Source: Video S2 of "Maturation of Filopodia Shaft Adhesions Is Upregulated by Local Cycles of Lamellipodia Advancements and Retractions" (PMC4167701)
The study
The authors let fibroblasts attach and spread on fibronectin-coated glass or on soft polyacrylamide gels, and film the integrin adhesions of filopodia (thin protrusions) together with the lamellipodium (the flat, sheet-like cell edge) beside them.

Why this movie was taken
It is the example of an adhesion located at the base of a filopodium, as opposed to its tip. The cell is a rat embryonic fibroblast (REF52) stably expressing β3-integrin-EGFP, untreated, spreading on fibronectin-coated glass. Single panel, an overlay: green is β3-integrin-EGFP, whose clusters mark cell-substrate adhesions; grey is differential interference contrast (DIC), which shows the cell edge and filopodia. The white rectangle marks the region magnified in the paper's figure. Confocal microscope, 37°C, 20 s per frame, stated as 5 to 25 min after plating; the printed clock runs from 0 to 1180 sec. Scale bar 5 µm. Some green fading by photobleaching is possible.

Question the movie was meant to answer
How do the shape, size and brightness of a β3-integrin cluster at a filopodium base change over time, and what does the cell edge next to it do meanwhile?

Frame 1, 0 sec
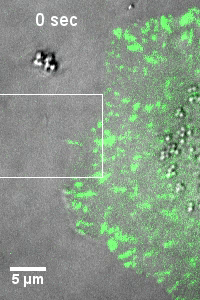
A fibroblast spreading on fibronectin pushes its edge outward with two actin structures: the lamellipodium, a sheet of branched actin, and filopodia, thin bundles of parallel actin. β3-integrin spans the membrane, binding fibronectin outside and, through adaptors such as talin, actin inside. In other work, nascent adhesions form in the lamellipodium and either disassemble within seconds to minutes or elongate along bundled actin; how far myosin tension is needed is still debated (PMC10325090). The movie asks how this plays out at a filopodium base, where the bundle meets the sheet, and whether the neighbouring edge advances or stalls as the cluster changes.

The cell is already well attached, with β3-integrin clusters along its margin and scattered beneath its body. Large or elongated clusters, many pointing roughly outward, crowd the upper corner and the lower lobe, suggesting adhesions under tension there. Between these, the row of adhesions is set back and mostly small, probably younger, but faint diffuse β3-integrin on the lobe-facing side shows thin lamellipodium already reaching about 2–3 µm beyond it. Within the boxed region, one slender cluster about 2 µm long lies ahead of the others, aligned with the outward direction, and is a candidate filopodial adhesion. DIC does not clearly resolve its shaft, so whether it sits at a base, shaft or tip remains open.

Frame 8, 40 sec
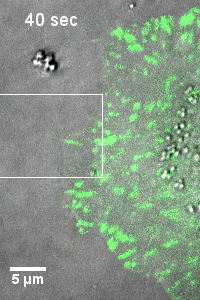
The cell is strengthening the slender β3-integrin cluster in the boxed region. Over 40 s it lengthens from about 2 to 2.5 µm and becomes brighter and more continuous. Its inner end stays nearly fixed while its outer end gains roughly 0.4 µm, so integrin is probably being added at the outward end, along an actin bundle, rather than the whole cluster sliding. Brightening also argues against bleaching dominating here.

Faint, diffuse β3-integrin outlines a thin sheet that reaches close to the cluster's outer end and joins the lower lobe, so thin lamellipodium extends well beyond the larger adhesions behind it. That placement fits a filopodium base, although no shaft is resolved.

Near the upper corner, a faint integrin streak appears ahead of the margin, possibly in a new filopodium. The DIC ridge along the lower lobe shifts and fades, consistent with a transient ruffle, while most large adhesions there persist.

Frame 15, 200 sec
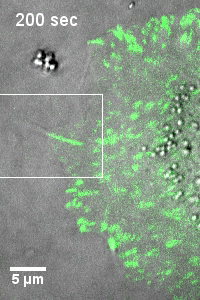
The cell is building one long adhesion along the inner part of a filopodium. The β3-integrin cluster in the box doubles from about 2.5 to 5 µm and brightens. Its inner end stays nearly fixed while its outer end advances in a burst: most of the gain comes between 60 and 120 sec, at roughly 1.7 µm/min, and growth then slows to about 0.5 µm/min. Outward addition of integrin onto an anchored structure, probably guided by the actin bundle, fits better than sliding.

DIC now resolves the shaft, running about 4 µm beyond the cluster by 200 sec, so this adhesion is at the base and not the tip. On the lobe-facing side the lamellipodium advances over the same period, by about 2–2.5 µm and mostly before 140 sec, so sheet and adhesion extend together; a brief ruffle crosses this edge around 160 sec.

At the upper corner, the faint streak has matured into a compact cluster, and a thin cell edge now slopes from it toward the box, as if the sheet spans between filopodial anchors. Meanwhile, the broad adhesion behind the boxed cluster dims and fragments. Bleaching alone seems unlikely, because the cell's overall β3-integrin signal hardly changes, so it is probably disassembling as the front moves on.

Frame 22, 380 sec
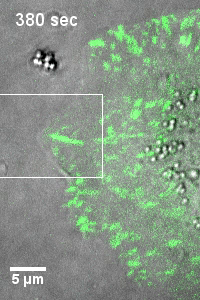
The cell has stopped lengthening the filopodium-base adhesion and is now consolidating it. The β3-integrin cluster stays about 5 µm long with both ends nearly fixed, while it brightens and its outer half thickens steadily, from about 0.7 to 1.1 µm. Integrin is probably being added sideways to an anchored structure.

The shaft ahead of it is no longer visible by 240 s, about when outward growth ends. The filopodium may have retracted or lifted out of focus; either could remove the track for further elongation, though timing alone does not prove this.

The main edge movement is on the flank facing the upper corner. There, faint β3-integrin of the lamellipodium fills in beside the long adhesion, mostly after 280 s, advancing about 3–4 µm until it is nearly level with the outer end; the first short integrin streaks appear in it. On the lobe-facing side the sheet only ruffles at 240–260 s and then forms a clearer edge sloping to the lower lobe, with small, weak clusters along it, probably nascent adhesions. The sheet reaches hardly past the long adhesion, so it is filling in beside this anchor rather than overtaking it.

The upper-corner cluster also thickens in place, whereas the patch behind the box keeps thinning while the cell's overall signal is constant, supporting selective turnover rather than general bleaching.

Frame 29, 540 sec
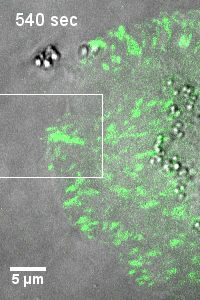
The cell is widening the filopodium-base adhesion while the lamellipodium on its lobe-facing side catches up with it. The β3-integrin cluster lengthens only slightly, to between 5.5 and 6 µm, but its outer half widens gradually from about 1.1 to 1.6 µm and its inner half brightens too. Integrin is probably being added sideways, now that new membrane and branched actin flank the former filopodium. Short integrin streaks also multiply beside its outer end.

Partway through, in little more than a minute around 420–480 sec, the edge between this adhesion and the lower lobe advances by roughly 1.5–2 µm, changing from a sloping, set-back margin to one nearly level with the adhesion's outer end. A small, bright β3-integrin cluster appears at this new margin by 480 sec and persists, probably a young adhesion stabilising it. On the corner-facing side, the sheet that filled in earlier holds its position close to the adhesion. The sheet hardly passes the long adhesion on either side. That fits an anchor supporting the sheet, but does not prove that it drives the advance.

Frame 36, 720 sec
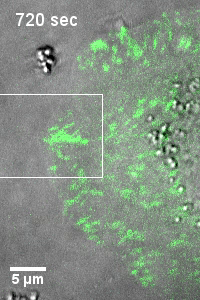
The cell is still enlarging the filopodium-base adhesion although the sheet at its outer end has stopped advancing. The β3-integrin cluster grows from nearly 6 to about 6.5 µm by roughly 620 sec and then holds. A small β3-integrin spot on the lobe-facing side of the old tip joins the cluster as a new outer end, about 0.6 µm further out, so the adhesion's long axis swings by about 10° and points more directly outward. Its inner end creeps only about 0.3 µm inward, a hint that integrin may also be added on the cell-body side. Short streaks fan out on both flanks, making the adhesion wedge-shaped, probably as actin of the surrounding sheet engages new integrin.

Between this adhesion and the upper corner, a narrow ruffle travels along the edge toward the corner at 560–660 sec, and the sheet there withdraws by 1–2 µm before re-extending. Small integrin clusters near the corner become clearer afterward, so lifting here may alternate with reattachment.

The young cluster beside the long adhesion and several lower-lobe adhesions weaken while the boxed adhesion keeps brightening, so it is being maintained more strongly than its neighbours. The final dimming at 720 sec is cell-wide and probably optical.

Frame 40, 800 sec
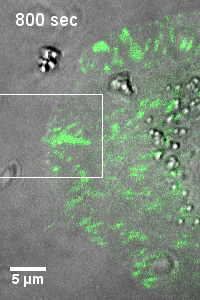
The cell now holds the filopodium-base adhesion in a maintenance state while the lamellipodium beside it pushes forward again. The β3-integrin wedge stays about 6.5 µm long and bright, with its short flanking streaks, even though the rest of the cell looks dimmer, probably from a focus change. A slight inward shift of its body is shared by the corner clusters, so it is drift rather than sliding.

A thin ridge curves around the adhesion's outer end at 740–780 sec, moving round to its corner-facing side, then fades. This is probably a ruffle: at the outer end itself actin still pushes without net advance. On the corner-facing flank, however, the faint β3-integrin of the sheet advances by about 1.5–2.5 µm by 800 sec, so the bay between this adhesion and the upper corner is closing. The young cluster on the lobe-facing side persists.

At the lower lobe, a fine process appears ahead of the margin at 780 sec, and by 800 sec a faint β3-integrin streak lies along the same direction, about 3–4 µm beyond the established adhesions. This may be a new filopodium beginning to attach.

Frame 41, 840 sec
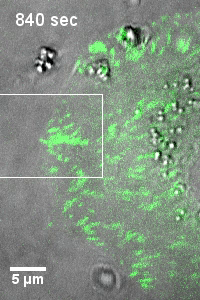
The cell keeps the filopodium-base adhesion in its maintenance state while the edge near the upper corner becomes active again. The β3-integrin wedge remains between 6.5 and 7 µm long and bright. Its roughly 0.4 µm outward displacement is shared by adhesions across the cell, so it is drift rather than growth or sliding. Adhesions also look brighter across the whole cell at once, as expected if focus has recovered, so the sharper separation of the short streaks on the corner-facing flank cannot yet be read as integrin concentrating along individual actin bundles.

At the upper corner, a thin DIC ridge about 2–3 µm long now borders the small integrin clusters and slopes toward the box. It is probably a ruffle or a lifted, folded edge beside those attachments; no clear advance of the sheet accompanies it in this interval.

The faint integrin streak ahead of the lower lobe persists at the same place as a compact spot less than 1 µm long. It has brightened more than the rest of the cell, so integrin is probably accumulating at this contact, which supports a newly attaching filopodium, although whether it will mature is open.

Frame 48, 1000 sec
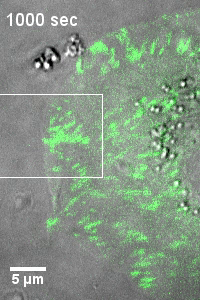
The cell is building a second anchor at the lower lobe, and the lamellipodium now spans from it to the filopodium-base adhesion. The small β3-integrin spot ahead of the lobe becomes a short streak by 860 sec, then thickens and brightens into a cluster about 2 µm long and over 1.5 µm wide by 960–1000 sec. It stays in place, so integrin is probably being recruited to a fixed contact. A fine process reaches beyond it at 920 sec, suggesting another filopodial adhesion behind the tip.

A nearly straight, thin edge joins the two adhesions by 960 sec, and a DIC ridge, probably a fold or ruffle, develops along it near the new cluster. This resembles the earlier filling-in beside the boxed adhesion and fits a sheet supported between anchors.

The boxed adhesion remains between 6.5 and 7 µm long and bright without net outward growth. On its corner-facing side the sheet edges forward by about another 1 µm, and over the same interval the streaks there become denser and broaden the fan, covering about twice the area, whereas the lobe-facing flank hardly changes. Integrin is probably engaging actin bundles in this newly spread sheet.

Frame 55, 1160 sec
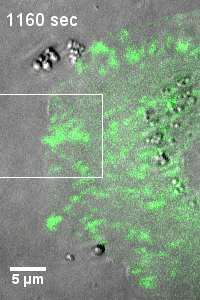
The cell closes most of the bay between its filopodium-base adhesion and the upper corner, while it continues to mature the second anchor at the lower lobe. Between 1000 and 1080 sec the lamellipodium advances there by about 1.5–2.5 µm; at 1080 sec a bright DIC ridge outlines the new edge, curving from the corner adhesions to the box, and it has largely faded by 1120 sec. The edge then holds. The ridge is probably a ruffle formed where the advancing membrane lifts or folds, but this time the ground gained is kept.

The boxed β3-integrin wedge stays between 6.5 and 7 µm long with both ends in place, and its corner-facing streaks still form a fan, now extending into the newly spread sheet, through 1140 sec. Their merging at 1160 sec, when adhesions blur across the whole cell, is a focus change rather than fusion. The sheet still does not pass the wedge's outer end.

The lower-lobe cluster grows from about 2.2 to 3.4 µm² in place by 1120 sec, before that blur, so integrin is probably still being added to a fixed contact. Another ridge runs along the concave margin below this anchor at 1080–1140 sec, also probably a ruffle.

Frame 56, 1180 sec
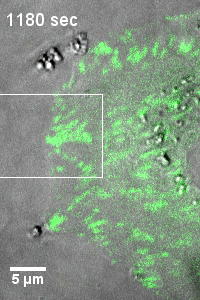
The cell has kept its filopodium-base adhesion intact. With focus partly restored, the flanking β3-integrin streaks separate again into a fan, supporting that their merging at 1160 sec was optical. The wedge is still between 6.5 and 7 µm long and bright, and its roughly 0.4 µm inward shift is shared by the corner and lower-lobe adhesions, so it is drift rather than sliding or growth.

The second anchor also persists, with small integrin clusters trailing inward from it, perhaps along actin bundles connecting it to the cell body. A thin edge with faint integrin spots curves between the corner and the box, and the bay there stays filled, but the lamellipodium has not passed the boxed adhesion's outer end.

Across the movie, this cluster first elongated outward along the filopodium, then widened and was maintained, while neighbouring lamellipodium filled in up to it on both sides: on the lobe-facing side by about 500 sec, and on the corner-facing side in steps until about 1080 sec. That sequence suggests an early anchor for the sheet, though the movie alone cannot show that the adhesion caused the advance or the stall.

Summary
The fibroblast spreads by pushing out actin-driven filopodia and lamellipodium, while β3-integrin clusters attach them to fibronectin. At 0 sec, a slender cluster about 2 µm long lies ahead of the larger adhesions. By 200 sec it has lengthened outward to about 5 µm from a nearly fixed inner end, most of it in a burst at 60–120 sec, with a filopodial shaft extending beyond it. Elongation stops at about 240 sec, when the shaft is no longer visible. The cluster then widens gradually in place, and by about 620 sec it is a wedge about 6.5 µm long that persists to 1180 sec. Lamellipodium fills in on both sides of it: close to its corner-facing flank by about 400 sec, on the lobe-facing flank by about 500 sec, and across the wider bay toward the upper corner in steps until about 1080 sec. Meanwhile the broad adhesion behind it fragments, and from about 800 sec a second anchor forms and matures at the lower lobe. Integrin recruitment is thus probably local and selective, favouring a few forward contacts.

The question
The base cluster changes from a slender 2 µm streak (0 sec) to a 5 µm rod (200–380 sec), then a broad 6.5 µm wedge with a fan of streaks (from about 620 sec). It brightens early and stays bright while several neighbours dim; display saturation and focus changes (720–800 and 1160–1180 sec) prevent finer measurement. The adjacent lamellipodium advances with its outer end until about 200 sec, fills in beside it on the lobe side by about 500 sec, and keeps filling the corner-facing bay, with pauses, ruffles and one withdrawal (about 560–660 sec), until about 1080 sec. It never clearly passes the adhesion's outer end. The movie answers the descriptive question clearly for shape and size, but only partly for brightness and edge position, because DIC contrast is weak and the sheet is traced mainly by faint integrin signal. It shows one adhesion and cannot establish causation.

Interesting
1. The first corner-facing streaks appear from about 300 sec, and most of the fan's later growth is on that flank (840–1120 sec, while the lobe-facing flank hardly changes), in sheet that has newly filled in. Lateral actin bundles in that sheet may be engaging new integrin. The asymmetry and order are fairly clear, the cause uncertain. Imaging labelled actin and talin, with brief myosin inhibition, would test whether streaks follow bundles and need tension.

2. The cell matures a second forward contact from a faint streak at 800 sec to a cluster of about 3.4 µm² by 1120 sec, and a nearly straight edge spans the two anchors by 960 sec. Anchors may hold the edge between them under tension. The sequence is clear, the mechanics a guess. Laser-ablating one anchor would test whether the edge retracts, and traction microscopy could measure its load.

3. The broad adhesion behind the box loses about a third of its β3-integrin signal by 380 sec while the base cluster grows and the cell's overall signal stays constant. Integrin or load may shift forward. Selective loss is clear, transfer speculative. Photoconvertible β3-integrin would test whether molecules move between them, and tension sensors whether load does.

